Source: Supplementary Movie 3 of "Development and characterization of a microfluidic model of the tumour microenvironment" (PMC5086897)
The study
The authors build a simple polystyrene microfluidic device in which human tumour cells are embedded in collagen hydrogel in a central chamber between two lateral channels that carry medium. They use it to follow cell state and drug response in real time at different distances from the channels.

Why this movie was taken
It is part of the cell viability tests, with no drug. HCT-116 human colon carcinoma cells were seeded at 40 million cells/ml in collagen. Calcein (CAM) labels viable cells green; propidium iodide (PI) labels dead cells, which have lost membrane integrity, red. Single panel, fluorescence time-lapse. The cell-filled central chamber (designed 2000 µm wide, bordered by pillars) spans the view; the lateral channels run along its left and right sides and hold no hydrogel. The printed clock, apparently hours:minutes, runs from 00:00 to 23:40, about 10 min per frame judging from the frame count. No scale bar is visible in the frames supplied.

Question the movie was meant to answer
Does cell viability change over the first day in the device, and if so, where and when?

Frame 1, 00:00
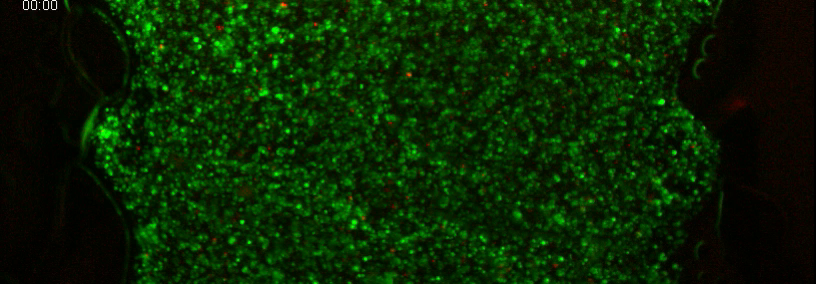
The HCT-116 carcinoma cells sit packed in collagen, as a slab of tumour with a medium channel along each flank standing in for blood vessels. Oxygen and glucose must diffuse in from these channels, and waste must diffuse out. Polystyrene passes little oxygen, so the cells midway between the channels, about 1 mm from either, depend on whatever their neighbours leave unconsumed. At 40 million cells/ml that demand is heavy, and the experiment asks whether the cells can stay alive across the whole width for a day without any drug.

Living cells cleave calcein-AM with their esterases and hold the fluorescent product behind an intact membrane; PI enters only cells whose membrane has failed and binds their nucleic acids.

At the start almost the whole population is viable: calcein-retaining cells, single or in small clusters, fill the chamber from edge to edge, including the gaps between pillars. The few PI-positive cells are scattered with no clear preference for core or margin, so they were probably damaged during handling and embedding rather than starved. Calcein is somewhat stronger in the half of the slab nearer one channel and lower across the other half, with no dip centred on the middle; uneven dye loading, cell density or focus could explain such a one-sided slope, which is not the two-sided pattern that supply from both channels would give.

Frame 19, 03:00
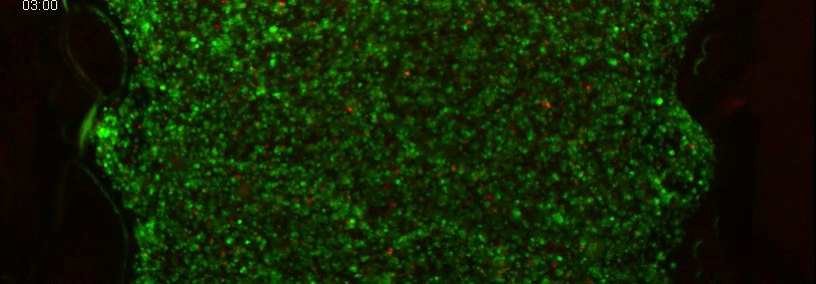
The carcinoma cells remain mostly viable three hours in, but a few more have lost membrane integrity. New PI-positive cells, several appearing by about 02:00, lie both in the interior and close to a pillar, within easy reach of medium. This scattered pattern favours delayed death of cells stressed during detachment and embedding over starvation, which should select the core first.

A faint, diffuse PI signal also rises, by nearly the same amount in core and flanks, and it rises in the cell-free channels too. Much of it is therefore probably PI or background in the medium, with dying cells out of focus adding to it inside the gel. It says nothing yet about trouble in the core.

Calcein falls by roughly 8% in the interior while the cells along the brighter flank gain about 6%. Uniform bleaching cannot brighten one edge, so those flank cells may still be loading dye from the medium, or a focus change may favour them; this is not evidence of interior death.

Cells and clusters largely keep their places, so the collagen is holding them and the new PI signals reflect local changes rather than dead cells drifting in. Oxygen in the core is probably already falling, but these dyes report membrane failure, which comes later.

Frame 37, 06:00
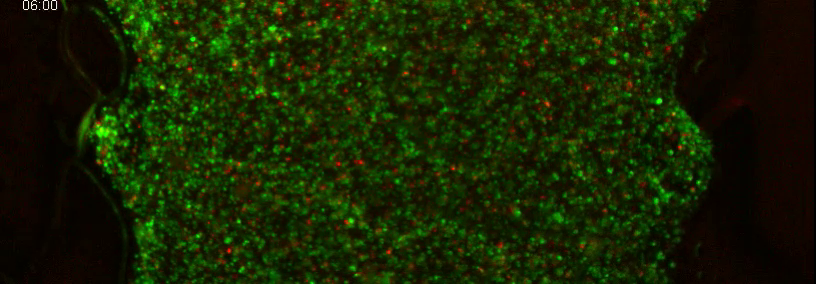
Membrane failure is becoming more common in the carcinoma cells, but the core is not yet singled out. Between 03:00 and 06:00 PI-positive cells increase gradually from one channel side to the other, more clearly after about 04:30, and include cells in the pillar gaps right beside medium. Lack of oxygen or glucose alone would not explain deaths there, so delayed damage from detachment and embedding remains the likelier cause at the margins; early core stress could be adding to it unseen.

Not every brighter PI signal is a new death. A cell beside a pillar was already faintly PI-positive at 03:00 and simply brightens, as expected if PI is still reaching and binding exposed nucleic acid. A nearby calcein-bright cell gradually gains PI signal, which may be a membrane beginning to leak, or a dead cell overlapping a live one. The diffuse PI haze also rises, so dye penetration probably inflates the apparent count.

Calcein-retaining cells still dominate across the full width.

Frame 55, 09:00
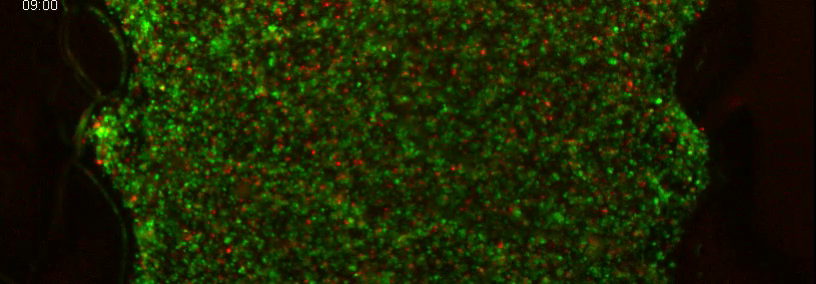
Membrane failure keeps spreading slowly through the carcinoma cells, with no sudden wave and no preference for the core. PI-positive cells become more numerous from flank to flank between 06:00 and 09:00, and PI rises at least as much near the channels as in the middle. Interior calcein holds nearly steady overall. Nothing here separates poorly supplied cells from well supplied ones, so starvation is not yet visible, although PI would report it late.

Cells at the best-supplied sites are dying too. In one pillar gap, a cell beside the brightest calcein cluster is strongly PI-positive by about 06:30, while its neighbours keep calcein. Such cell-by-cell loss suggests individual damage, although nine hours is late for embedding injury alone; phototoxicity or dye toxicity may contribute. A PI-positive body that appears just outside the bulging gel margin between 06:30 and 07:00 is different: no calcein-bright cell occupied that place before, so it is probably a dead cell that lodged there from the medium.

The gel's bulge in the opposite gap keeps drawing back toward the chamber, by very roughly 10 µm in these three hours if the chamber is taken as 2 mm wide. Living cells may be pulling on the collagen, though gel settling is possible.

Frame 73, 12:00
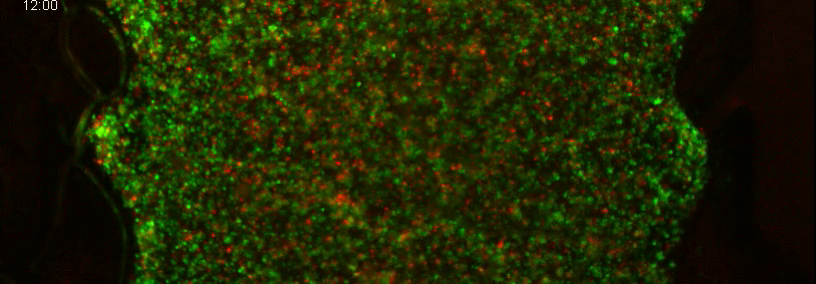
Membrane failure is now concentrating in the interior, the first real sign that distance from medium matters. PI in the core begins to pull ahead of the flanks at about 10:00 and most clearly from about 11:00, as patches of neighbouring carcinoma cells brighten together across a broad central zone. Cells along both flanks mostly keep calcein and gain little PI: their earlier rise has almost stopped, while the core reaches nearly 1.3 times the flank signal by 12:00. Bleaching or general dye entry would not favour the core this way. Distinct calcein-bright cells also become fewer in the interior but not along the margin nearer the affected zone.

The likely cause is shortage of oxygen, glucose or both: as ATP falls, ion pumping fails, cells swell and membranes rupture. Neighbours sharing the same depleted, probably acidified gel would fail together, unlike the isolated deaths before.

The zone is patchy, not a sharply bounded necrotic core, and leans toward the channel whose flank is brightest in calcein, perhaps from uneven cell density or supply. Many calcein-retaining cells persist within it, so viability there is declining rather than lost.

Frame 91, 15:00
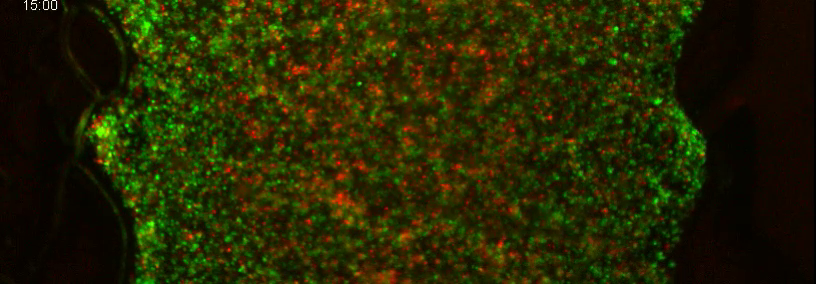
The core is now clearly losing viability faster than the flanks, and the dying zone is expanding. Between 12:00 and 15:00, PI rises steadily across the middle of the chamber, while the carcinoma cells near both channels keep strong calcein and add few PI-positive neighbours. The growth is one-sided: the zone's border toward the bulging gel margin moves outward by very roughly 250 µm, taking the chamber as 2 mm wide, while its opposite border stays put. The zone therefore sits closer to midway between the channels than before, as expected with supply from both sides. Light or dye toxicity should strike the whole field, so this pattern weakens both as the main cause and strengthens the case for diffusion-limited supply.

Death also deepens within existing patches: mixed calcein and PI clusters gain PI, most visibly after about 13:30, yet calcein in them barely falls on average. Living and dead cells probably overlap in depth there, so PI gain is the better guide, and part of it may be dead cells still taking up dye. A few core cells stay sharply calcein-bright throughout, so neighbours differ in tolerance, perhaps through ATP reserves or glycolytic capacity. The border remains gradual, not a sealed necrotic edge.

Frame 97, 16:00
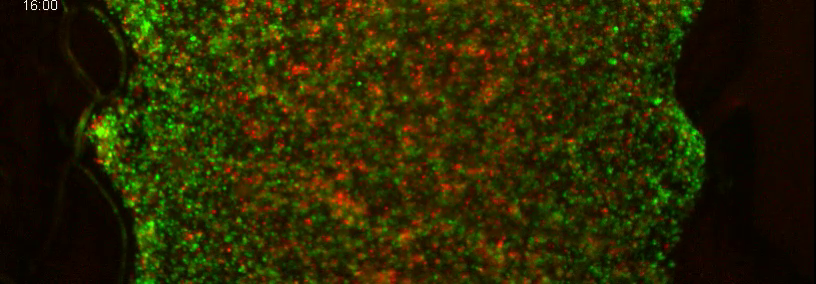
The core keeps losing viability over this hour, at about the pace of the preceding three hours. Almost no isolated carcinoma cell switches abruptly from calcein to PI. Instead, mixed patches in the middle edge further toward PI, most clearly one cluster on the side of the core nearer the bulging gel margin, where PI strengthens gradually while some calcein remains. The frame at 16:00 is slightly brighter throughout than the one before it, flanks and channels included, so it exaggerates the hour's gain. Part of the gain may also be already-dead cells still binding dye.

Both flanks hold their calcein, and the PI-rich zone does not measurably advance toward either channel. Individual calcein-bright cells deep in the core also survive the hour beside PI-positive neighbours. Shortage there therefore seems to kill cells at different times over many hours, rather than through one shared collapse. Each death also removes a consumer of oxygen and glucose, which could ease the shortage for survivors, though these dyes cannot test that.

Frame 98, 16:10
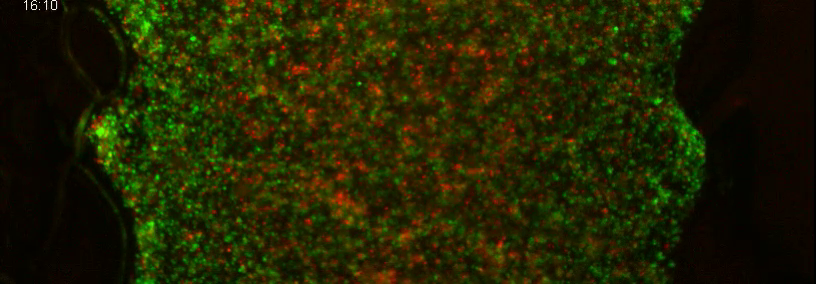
The carcinoma cells do not visibly change state over these ten minutes. The core keeps the same patches of PI-positive and calcein-retaining cells, both flanks stay largely viable, and no cell can be seen switching from calcein to PI. In the pillar gap, the brightest calcein cluster and the PI-positive cells touching it keep their places and their staining, so those deaths are not spreading to their neighbours on this timescale. The picture does dim, by about a tenth in calcein and a sixth in PI, but core, flanks and cell-free channels dim together, so this is an imaging change and not dye loss from failing membranes.

A single cell can lose membrane integrity within minutes, so this stillness means few cells are crossing that point at any moment. It fits the slow, staggered loss seen over the past hours, with stressed core cells probably still intact but running down ATP, which these dyes cannot show.

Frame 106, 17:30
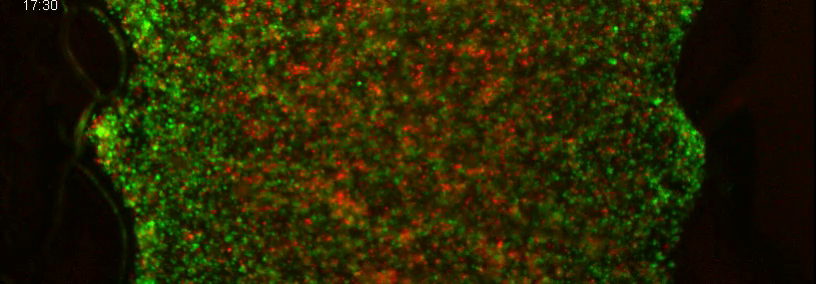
The core carcinoma cells continue to lose viability, but only slightly over these 80 minutes. The field-wide dimming at 16:10 largely reverses by 16:20, so most of the apparent brightening since then is imaging; beyond it, PI in the core rises a little further than in the flanks. The gain lies within patches that were already mixed or PI-positive, and average calcein between them hardly changes. No wave of new deaths crosses the core, and no cell clearly switches from calcein to PI. Part of the drift may be PI still binding nucleic acids in cells that died earlier, so it probably overstates the number of fresh membrane failures.

Compact calcein-bright cells in the core keep their dye throughout, although PI-positive neighbours lie close by. Their membranes and dye retention are intact, so local death is not rapidly lethal to adjacent cells. They may simply need less ATP or sustain glycolysis longer.

Both flanks remain rich in calcein. The PI-rich zone at most creeps a few cell diameters toward the bulging gel margin and does not move toward the other channel. That still fits supply from both channels protecting the margins while the core declines cell by cell, though oxygen and glucose are not measured here.

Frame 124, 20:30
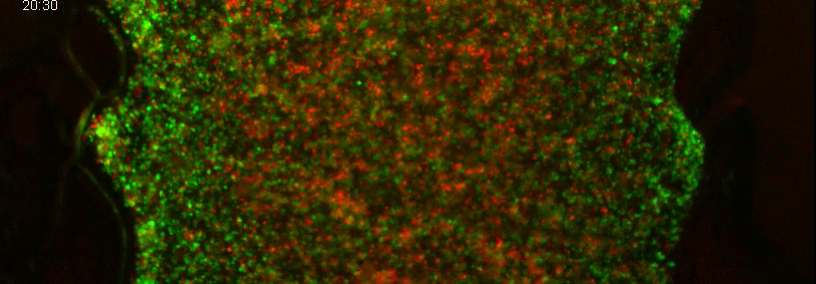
The zone of death is creeping outward again. Over these three hours PI rises across the core, and the strongest new gains lie on its side nearer the bulging gel margin, where the border advances by about 50 µm, taking the chamber as 2 mm wide; the border facing the other channel stays where it was. The carcinoma cells there probably had just enough supply until now, or were simply slower to fail. The advance could also include PI binding late in cells that had already died.

The change is carried by PI rather than by calcein. Average core calcein holds nearly steady and distinct calcein-bright core cells become only slightly fewer, so new deaths are few compared with the living and out-of-focus dye around them. Patches keep their places, so dead cells are not moving; the cells at the border are changing state.

Cells along the flank that began brightest gain more calcein under the same illumination, so uniform bleaching cannot explain the contrast; they may be better able to load or retain dye. Both margins remain largely viable, and a few core cells still hold bright calcein. Supply and demand have therefore not yet come into balance, at least on the bulging side.

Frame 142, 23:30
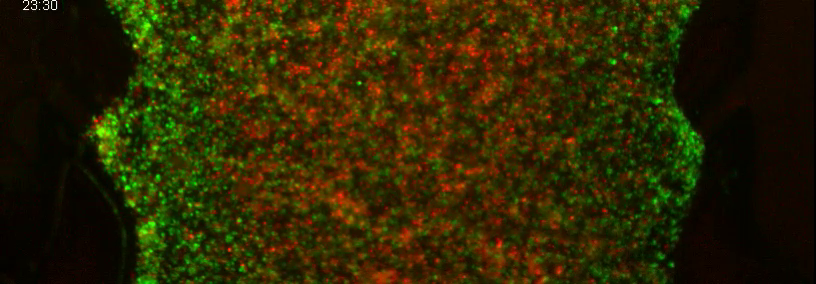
Nearly a day in, the tumour slab has a largely viable margin and a core of mixed living and dead carcinoma cells, and change within the core is now slow. PI in the middle of the core barely gains on the flanks over these three hours, calcein there falls by only a few per cent, and somewhat fewer distinct calcein-bright cells remain. No burst of membrane failure appears. The border toward the bulging gel margin still moves outward by roughly 35 µm, taking the chamber as 2 mm wide, while the opposite border hardly shifts. The core may be near exhaustion of its vulnerable cells, or PI may be near saturation in those already dead; the moving border argues against a settled balance between diffusion and consumption.

At one flank, the calcein-rich cluster in the pillar gap and its PI-positive neighbours persist. The bright line beside the cluster is gone by 22:40 and the outline of the pillar next to it by 23:00, probably a shift of a liquid interface, while fainter lines around the other pillar remain; the cells show no visible response.

Over the day, then, viability falls mainly in the core, most clearly from about 11:00, while most flank cells survive. Limited supply of oxygen, glucose or both is the likeliest cause, but neither was measured here. Scattered calcein-bright core cells show that the loss remains incomplete.

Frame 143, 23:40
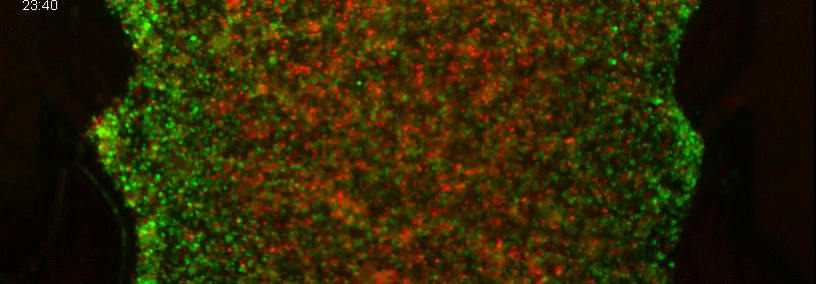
The carcinoma cells do not visibly change state in these last ten minutes. In the pillar gap, the calcein-rich cluster and the PI-positive cells at its tip keep their places and staining, and the core keeps the same mix of PI-rich patches and calcein-retaining survivors. Few cells, if any, are losing membrane integrity at this moment, which fits the slow, staggered decline of the past hours. Core cells that still hold calcein could nonetheless be short of ATP, since these dyes show only esterase activity and membrane integrity.

The movie therefore ends with largely viable flanks and a partly dead core, most likely because cells near the channels use up oxygen, glucose or both before they reach the middle. Measuring oxygen and glucose, or repeating at lower cell density, would test that.

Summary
HCT-116 carcinoma cells share a collagen slab fed from its two flanks. Oxygen and glucose diffuse inward while the cells consume them, so the middle should be supplied worst. Calcein marks cells with active esterases and intact membranes; PI marks cells whose membranes have failed.

At 00:00 nearly all cells were viable, with scattered PI-positive cells. Through 09:00 PI-positive cells accumulated across the whole width, as much beside medium as in the core, so handling damage or dye or light stress probably contributed. The flanks then gained little more PI, while from about 10:00–11:00 PI rose preferentially in the interior, reaching roughly 1.5 times the flank signal by 15:00. The dead zone began nearer the calcein-bright flank and grew across the middle toward the bulging gel margin, fast between 12:00 and 15:00. From 16:00 to 23:40 the decline slowed but did not stop: the core became more PI-rich, its average calcein fell only slightly, and that same border crept outward by a further 100 µm or so, taking the chamber as 2 mm wide, while the opposite border stayed still. A full balance between supply and demand was therefore not reached. Starvation of the core is likely but was not measured.

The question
Yes, viability changes during the first day, mainly in the core, while most cells near both channels survive. The movie answers where clearly: 00:00 shows calcein across the width, whereas 16:00 and 23:40 show a PI-rich middle between calcein-rich margins. It answers when only partly. Scattered deaths rise by 09:00, regional loss emerges at about 10:00–12:00, and the contrast is plain by 15:00–16:00, but PI entry and binding lag behind injury. The movie does not give a viable fraction, because focus, dye loss and overlapping cells blur counts. Nor does it establish the cause, since oxygen, glucose and pH are unmeasured and only one chamber is shown. In other work, breast cancer cells at 30 million/ml formed a large necrotic core in a gas-permeable chip built to avoid oxygen gradients, while lower densities stayed viable (PMC7730115), so nutrient depletion alone can suffice; this polystyrene chip could add hypoxia.

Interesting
First, individual core cells stay calcein-bright beside PI-positive neighbours, at 16:00, 17:30 and 23:40. They may tolerate shortage through lower ATP demand or sustained glycolysis. I am confident they persist, but unsure why. Hypoxia and ATP reporters, followed by regrowth of recovered survivors, would test this.

Second, the margins become brighter in calcein. The bulging gel margin draws back through the day, by roughly 40 µm and fastest in the first hours, and its rim becomes richer in calcein-bright cells. The flank at the opposite channel gains more than a third in calcein without more distinct bright cells. Cell traction may compact the collagen, cells may gather or divide near medium, or flank cells may keep loading dye. The retraction and brightening are clear; the cause is not. Collagen imaging, myosin inhibition, nuclear tracking and cell-free gels would separate these explanations.

Third, core death appears in patches and spreads to one side only. Local crowding may deepen shortage or acidity, or dying cells may harm neighbours. The pattern is clear, its cause speculative. Mapping initial cell density against death time, with oxygen and pH sensors, at several seeding densities, would test it.

